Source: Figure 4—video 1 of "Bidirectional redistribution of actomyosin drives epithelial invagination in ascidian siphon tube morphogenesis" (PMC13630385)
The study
The authors examine how contractile actomyosin in epithelial cells relates to cell and tissue shape while the atrial siphon forms from the head epidermis of Ciona embryos. They use staining, myosin mutants, optogenetics and computer simulations.

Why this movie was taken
It is the control for an optogenetic experiment. The active tool joins myosin light chain phosphatase parts (PP1C and MYPT169) to BcLOV4, which moves to the plasma membrane in blue light, so that myosin activity there is lowered. The control protein filmed here, PP1C::MYPT169::mCherry::NES, lacks BcLOV4 and so has no light-driven membrane recruitment. It is expressed from an epidermal (Epi1) promoter plasmid introduced by electroporation. Red is mCherry on this protein, so only expressing cells are visible. Live confocal imaging, single panel; 488 nm light for a stated 1 h, at about 16–17 h post-fertilization. The printed clock runs from 0:00:00 to 1:09:50, with about 8 distinct frames (roughly 10 min apart if evenly spaced). Scale bar 10 µm.

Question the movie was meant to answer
What happens to the shape of the siphon primordium and its cells under blue light when the tool lacks its light-sensitive part?

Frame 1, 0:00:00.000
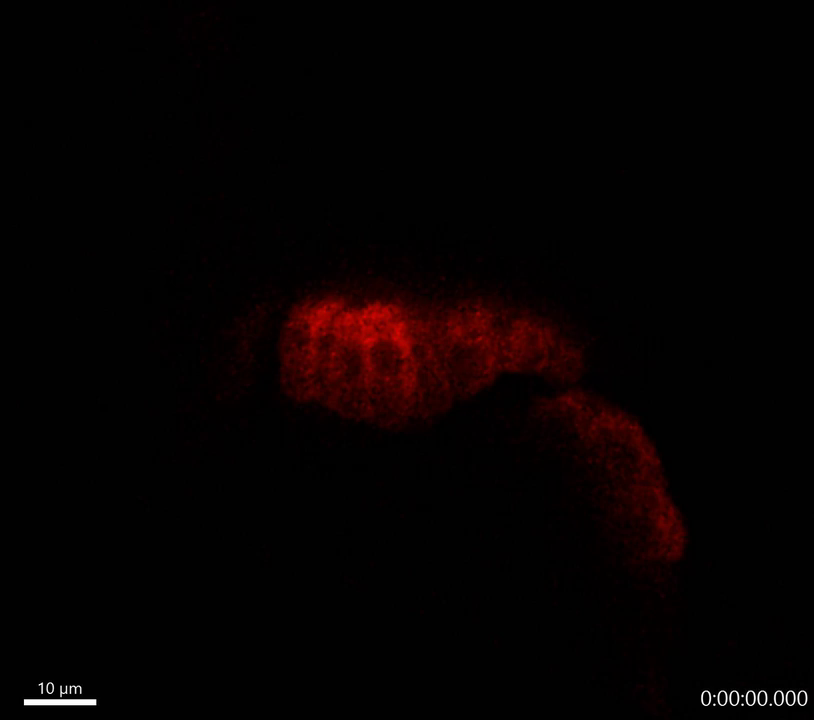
The atrial siphon primordium is a patch of head epidermis that will fold inward and form a tube. Its cells adhere side by side, with their apical faces toward the outside and their basal ends toward the embryo's interior. In epithelia generally, phosphorylated myosin II pulls on actin: apical tension narrows cell tops, while lateral tension can shorten cells and help a thickened sheet bend inward. Myosin phosphatase (PP1C with its MYPT1 targeting part) opposes this by dephosphorylating the myosin light chain. The control protein carries these parts but lacks BcLOV4, so blue light should not recruit it to the membrane, and folding should proceed if neither light nor expression alone disturbs it.

At the start, the primordium is already thickened but has not clearly invaginated. Tall, closely packed cells, roughly 15 µm or more high at the centre, bulge basally and taper toward a thinner flank, while the outer surface is nearly flat with at most a slight dip. The mCherry protein fills the cytoplasm and spares round nuclei, as its nuclear export signal predicts, with no distinct membrane enrichment. The stronger apical signal probably reflects more cytoplasm above the nuclei. Expression varies between cells, and dark gaps may hold unlabelled neighbours, since electroporation is often mosaic.

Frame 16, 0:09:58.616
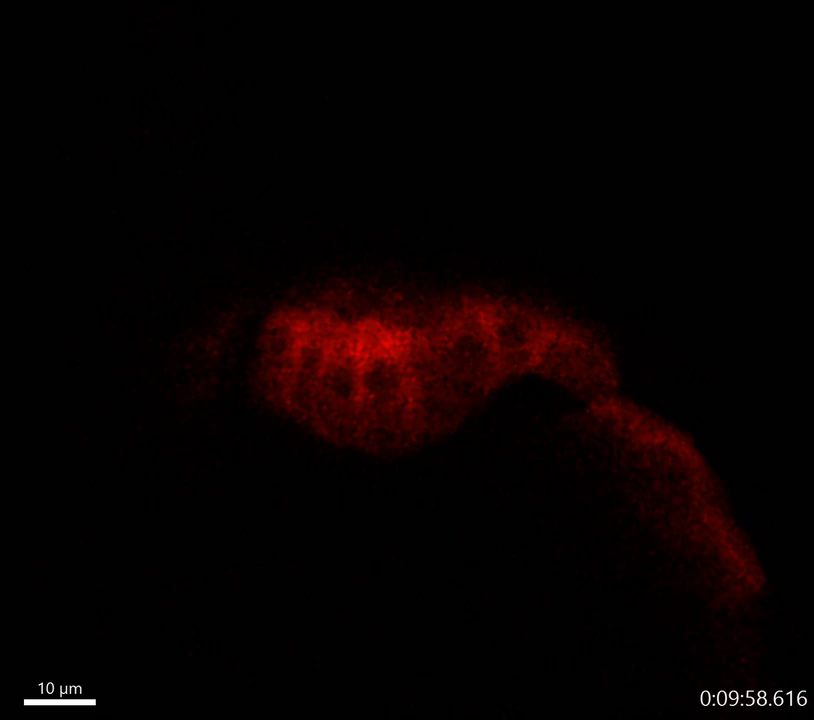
The primordium is starting to bend inward. Its central cells have sunk relative to the flank toward the thinner epidermis: their nuclei lie about 2–3 µm deeper and their basal ends about 3–4 µm deeper, while a shallow apical dip of roughly 1.5–2 µm has appeared. Because the basal ends have dropped further than the apical floor, these cells now measure about 18 µm, up from about 16 µm, so the early bend does not involve shortening and may go with lengthening. Basally, the bulge is rounder and the notch beside it more distinct. Apical actomyosin tension is probably pulling the outer surface inward while the cells stay tall, though myosin is not visible here and push from surrounding tissue could contribute.

The faint signal above the dip may come from its rim at another depth. The section also spans more tissue, with additional flank nuclei visible, so a change in focal plane or embryo position could account for part of the shape change and of the apparent lengthening.

The control phosphatase remains cytoplasmic, without clear membrane recruitment, consistent with its lack of BcLOV4.

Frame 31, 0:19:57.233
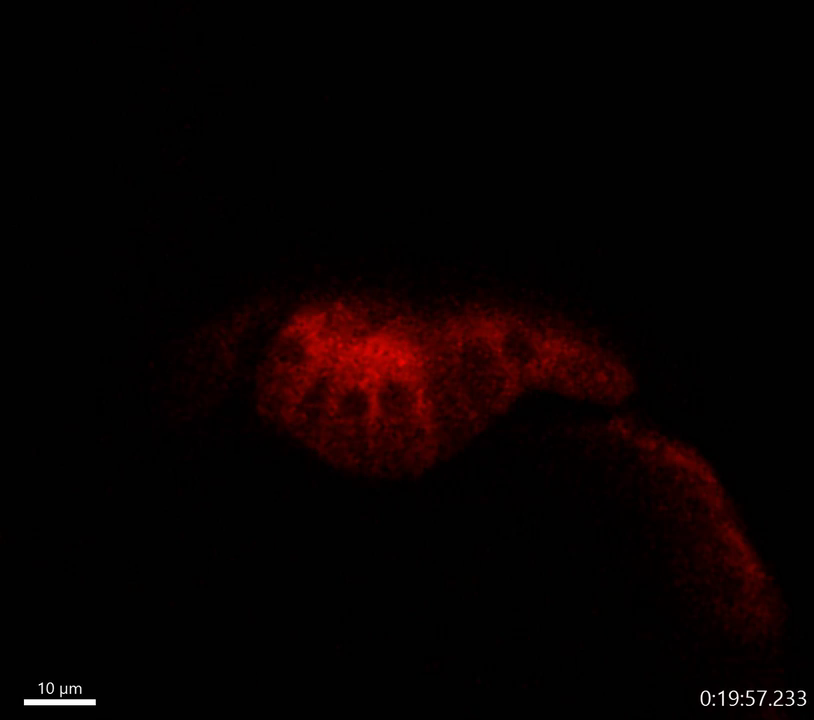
The primordium keeps moving inward, mostly on its basal side. Its central nuclei and basal ends have dropped about 2–3 µm, roughly 1–2 µm more than the flank nuclei, so whole-embryo drift explains only part of the descent. The apical surface has sunk less, about 1–1.5 µm, and the dip between its shoulders is only slightly deeper, near 2 µm. The central cells are therefore still tall, perhaps slightly taller at about 19 µm: this phase shows no sign of lateral shortening.

The bright apical cytoplasm has sunk by about 1.5 µm and become deeper, and the nuclei sit in a row beneath it. Apical constriction could do this, displacing cytoplasm and nuclei basally as cell tops narrow. However, the band as a whole is no narrower from side to side, and cell borders and myosin are not labelled, so narrowing of the individual cell tops is inferred. Where the flank met the thin epidermis there is now a gap, more likely an unlabelled cell or altered section than a break.

The control phosphatase still shows no membrane enrichment, and folding continues with it present under the illumination protocol.

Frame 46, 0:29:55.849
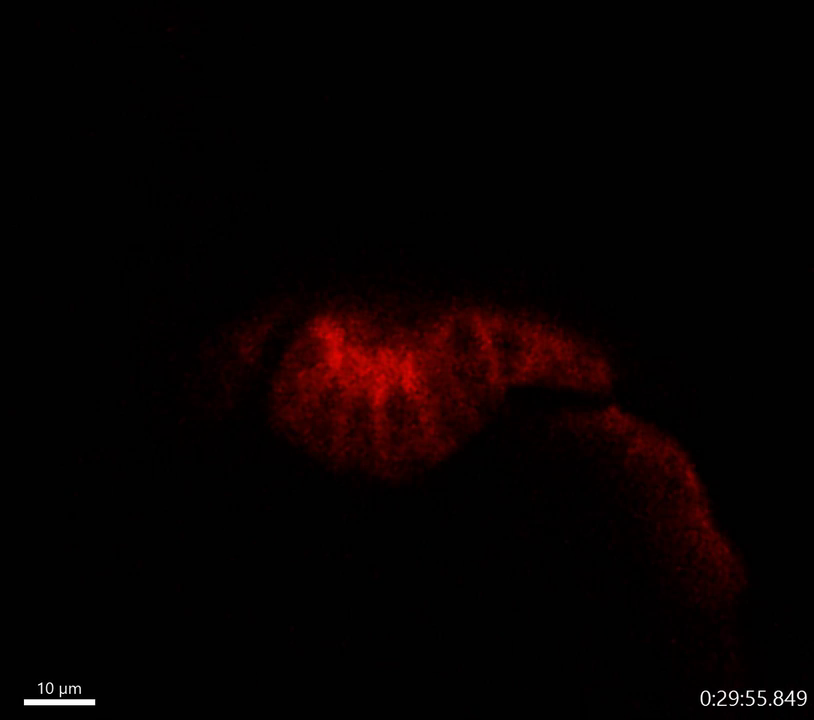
The invagination is deepening and tightening. The primordium's apical floor has sunk another 1.5–2 µm, more than its shoulders, so the dip is now about 3 µm deep, while the basal surface has barely advanced. The central cells therefore measure about 17–18 µm, down from about 19 µm. This could be the first hint of lateral shortening, but the difference is close to measurement error and needs the next frames to confirm it.

The upper sides of the primordium have also drawn together, narrowing it there by about 10%. The apical cytoplasm is now a compact, cupped band lining the dip, and paler nuclear regions fan out beneath it, as expected of cells wedged by apical constriction. Tension in apical actomyosin is the likely cause, although a shifted section or pressure from neighbouring epidermis could contribute.

The flank and thin epidermis now nearly meet, supporting the earlier view that their gap was not a tear. Streaks of control phosphatase between nuclei look like cytoplasm, so they are not evidence of membrane recruitment.

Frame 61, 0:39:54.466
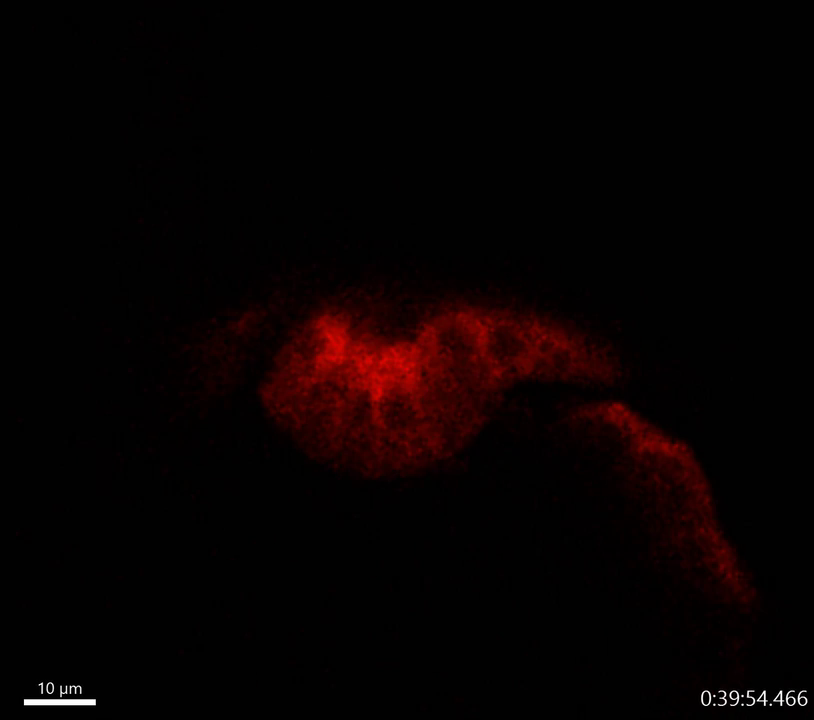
The primordium's dip is becoming a sharper pocket, now about 4 µm deep instead of about 3 µm. Most of this comes from its rim: the flank-side shoulder has rounded up and its wall has steepened, while the apical floor has descended by no more than about 1 µm. The shoulder nucleus next to the dip has shifted about 1 µm toward it, while its neighbour has hardly moved.

The central nuclei have not moved and the central basal surface stays at nearly the same depth, though it has become broader and flatter. The central cells stay near 18 µm tall, so the possible shortening seen earlier does not clearly continue. The basal bulge is slightly wider again, so the earlier narrowing should not be read as steady convergence.

Compact apical cytoplasm above a broad basal region fits cells held as wedges by apical tension, with the shoulder probably being drawn in. Nothing here shows lateral contraction lifting the basal side, although the nuclear rows are less distinct and a small shift in section could hide a small change.

The control phosphatase remains cytoplasmic, and the fold has not relaxed.

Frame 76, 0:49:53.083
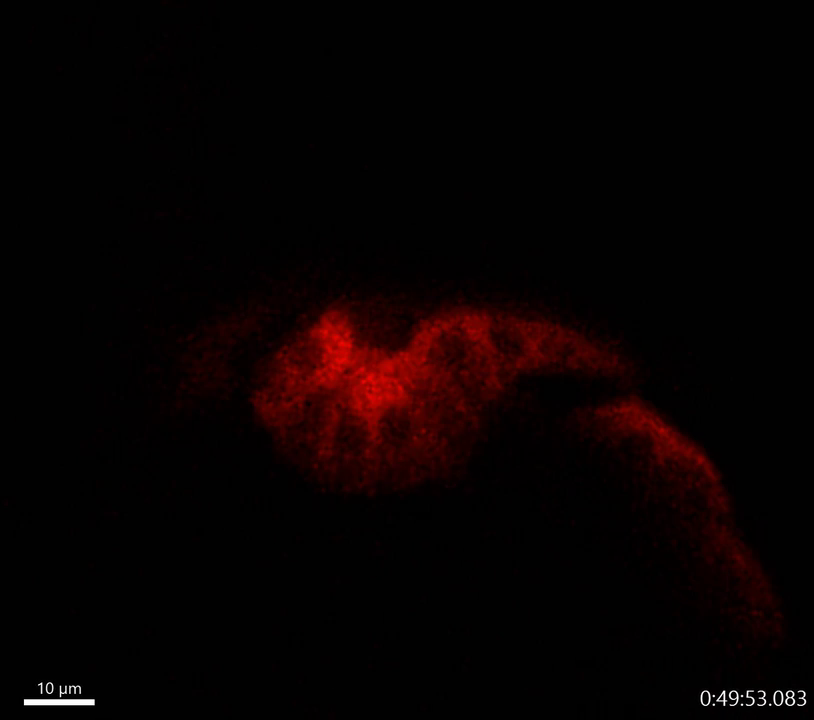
The primordium is deepening again. Its apical floor has sunk about 1 µm while both shoulders hold their height, so the dip is now about 5.5 µm deep, and its mouth has narrowed slightly, by less than 1 µm. The brightest cytoplasm has moved about 3 µm deeper, forming a wedge that narrows between the nuclei, and the clearest central nucleus lies more than 2 µm deeper. This fits cell tops held narrow by sustained apical tension, with their contents displaced basally. The shoulder nucleus facing the dip has dropped about 1.5 µm while its outer neighbour stays nearly put, which supports the idea that flank cells are being drawn into the pocket.

Beneath the floor of the dip, the central cells still measure about 17–18 µm, because their basal surface has advanced by about as much as the floor or slightly more. Folding here therefore proceeds by displacement of the whole cell inward rather than by further shortening. The basal edge is dim and uneven, and the outward shift of the thin epidermis suggests the embryo also moved or changed shape, so a change of 1–2 µm could be missed.

The control phosphatase remains cytoplasmic, and invagination continues.

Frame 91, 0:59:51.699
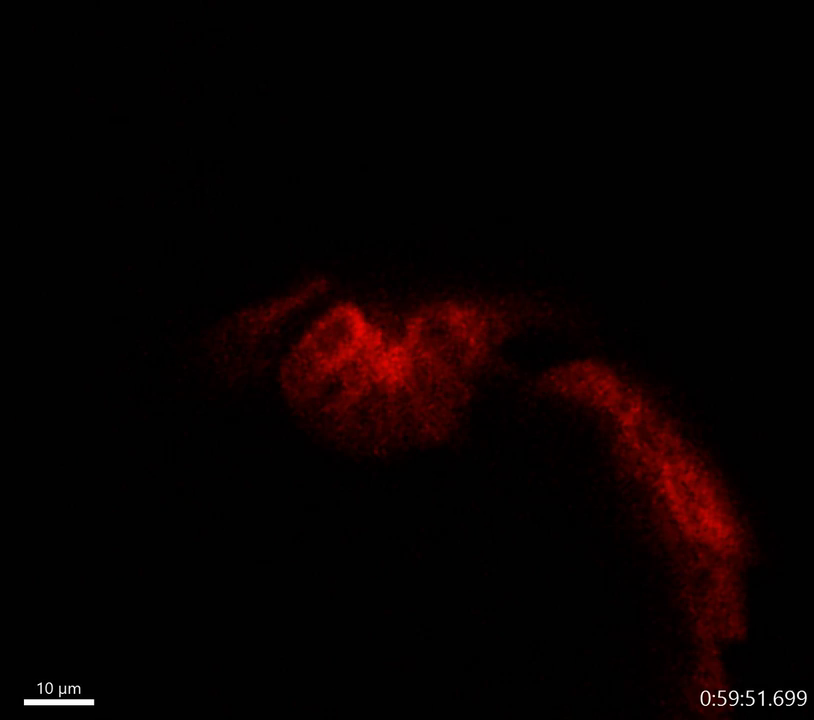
The primordium stays folded, but this section does not show it deepening further. The crests of its two rounded shoulders stand about 4 µm closer together, making the pocket a V, yet the visible dip is only about 4 µm deep, against about 5.5 µm before, because its apical floor lies 2–3 µm higher. Sustained apical constriction could draw the shoulders together, but it would not by itself raise the floor.

The central cells now measure about 14–16 µm, down from 17–18 µm, because their basal surface has risen about 5 µm. This is the largest apparent shortening so far and could mean lateral contraction. However, cells that shorten at constant volume should widen, and the primordium is instead narrower: with its flank, it covers about a third less area in the section. The outer flank has also faded almost entirely, the thin epidermis lies several µm closer and its outer edge breaks in abrupt steps, probably because the embryo moved during the scan, and a separate strip of epidermis appears on the opposite side. The embryo has therefore probably rotated or shifted, so this section may cut the primordium nearer its edge, and the shortening remains unproven.

The control phosphatase stays cytoplasmic, outlining a shoulder nucleus, and the fold does not reopen after about an hour.

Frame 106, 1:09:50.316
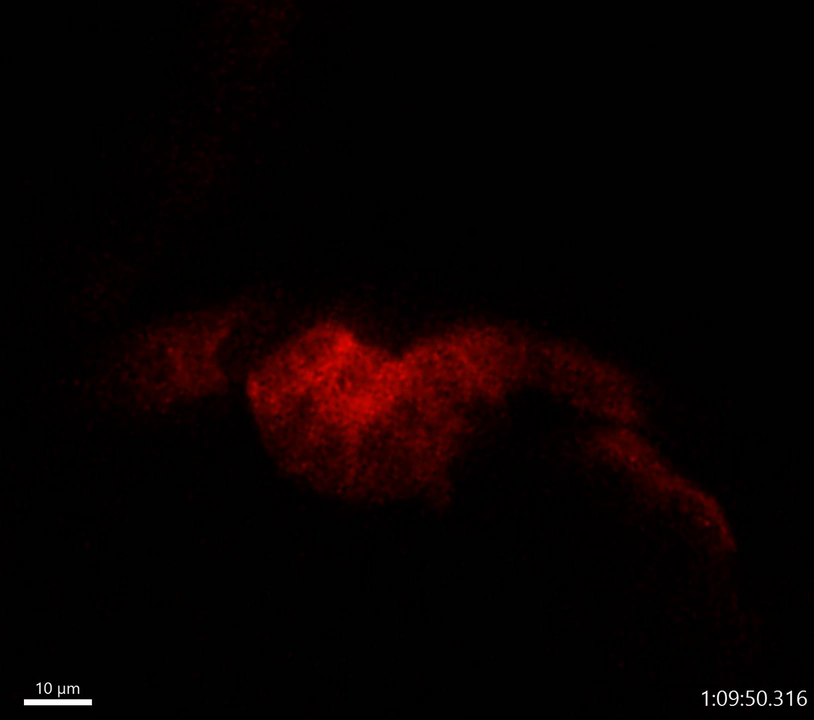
The primordium ends the movie still folded, and its central cells are still tall. They measure about 17–18 µm from the visible floor of the dip to the basal surface beneath it, up from about 15 µm ten minutes ago. The flank has also reappeared and again runs out toward the thin epidermis, the whole primordium has moved by several µm, and a faint band of labelled tissue, perhaps another part of the embryo, appears outside the head. The earlier shortening and very narrow V were therefore probably largely effects of the section. Apart from that time point the height has stayed near 17–18 µm since 30 minutes, so any lasting shortening from the tallest stage is at most 1–2 µm, within the uncertainty.

The dip now looks wider, about 4 µm below the shoulders: similar to ten minutes ago and shallower than at 50 minutes. This does not establish relaxation: the brightest cytoplasm still forms a deep wedge, several µm below the visible floor, with a streak continuing basally. Cells held narrow apically would look like this, although the section may simply graze the pocket's wall, since nuclei are also harder to see.

The control phosphatase remains cytoplasmic without clear membrane enrichment. Expressing it under this light protocol does not prevent invagination, but the movie cannot exclude a slower pace without an untreated comparison.

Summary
The atrial siphon primordium is an epithelial patch that folds inward. In epithelia generally, apical actomyosin tension narrows cell tops into wedges, and lateral tension can later shorten cells and deepen the fold; in Ciona, active myosin is enriched apically in this primordium (PMC10054466). Here the primordium began thickened with a nearly flat apical surface (0:00). By 10–20 min its central nuclei and basal ends had descended and a shallow dip of about 2 µm had formed. The dip then deepened to about 3, 4 and 5.5 µm at 30, 40 and 50 min, becoming a distinct pocket between two shoulders, with bright cytoplasm packed into a wedge beneath it. Apical constriction probably drove this, but neither myosin nor cell borders were labelled. Apparent central height rose from about 16 µm to 18–19 µm by 10–20 min, then stayed near 17–18 µm at 30–50 and 70 min. A drop to about 15 µm at 60 min reversed, probably because the section shifted as the embryo moved. At 70 min the fold persisted, with a wider visible dip about 4 µm deep. The control phosphatase stayed cytoplasmic, without clear membrane recruitment.

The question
The primordium still invaginates under the blue-light protocol when the phosphatase lacks BcLOV4: it goes from nearly flat (0:00) to dipped (0:20), then to a clear pocket (0:40 and 0:50) that remains at 1:09. In the paper's companion movie of the active tool (Figure 4—video 2), filmed over the same time, the signal gathers into cell outlines and spots and the primordium's surface stays convex, with no dip. The contrast fits a need for light-driven recruitment to block folding, but it is one embryo each. Here the central cells appear to become wedges and stay tall. The movie answers the tissue-shape question clearly for this embryo, but cell shape only partly, because borders are unmarked and nuclei blur late on. It shows no clear sustained lateral shortening; a change of 1–2 µm after 20 min cannot be excluded. Whether the pace is normal needs an untreated embryo. The light's exact start and end are not marked in the frames.

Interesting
1. The central cells may lengthen by 2–3 µm as folding begins, with nuclei moving basally by 20 min. Narrowing apices could push cytoplasm and nuclei downward at constant volume. Nuclear descent is fairly certain, lengthening less so, since the section also changed. Membrane- and nucleus-labelled 3D imaging could measure cell height, apical area and volume.

2. The flank shoulder rounds up, and its nucleus beside the dip shifts toward the dip by 40 min and then deeper by 50 min, while the outer neighbour barely moves. The pocket may recruit adjacent flank cells. Confidence is moderate, since shifts are only 1–1.5 µm and only one flank is well labelled. Tracking cells on all sides, or cutting the shoulder junctions by laser and measuring recoil, would test this.

3. A dark gap beside the primordium, opposite the flank, persists from start to finish, with faintly labelled tissue beyond it. It could be a non-expressing cell, possibly at the primordium's boundary, or a real space. Confidence is low. A ubiquitous membrane marker would distinguish these, and comparing expressing with non-expressing cells would reveal any effect of the control protein.

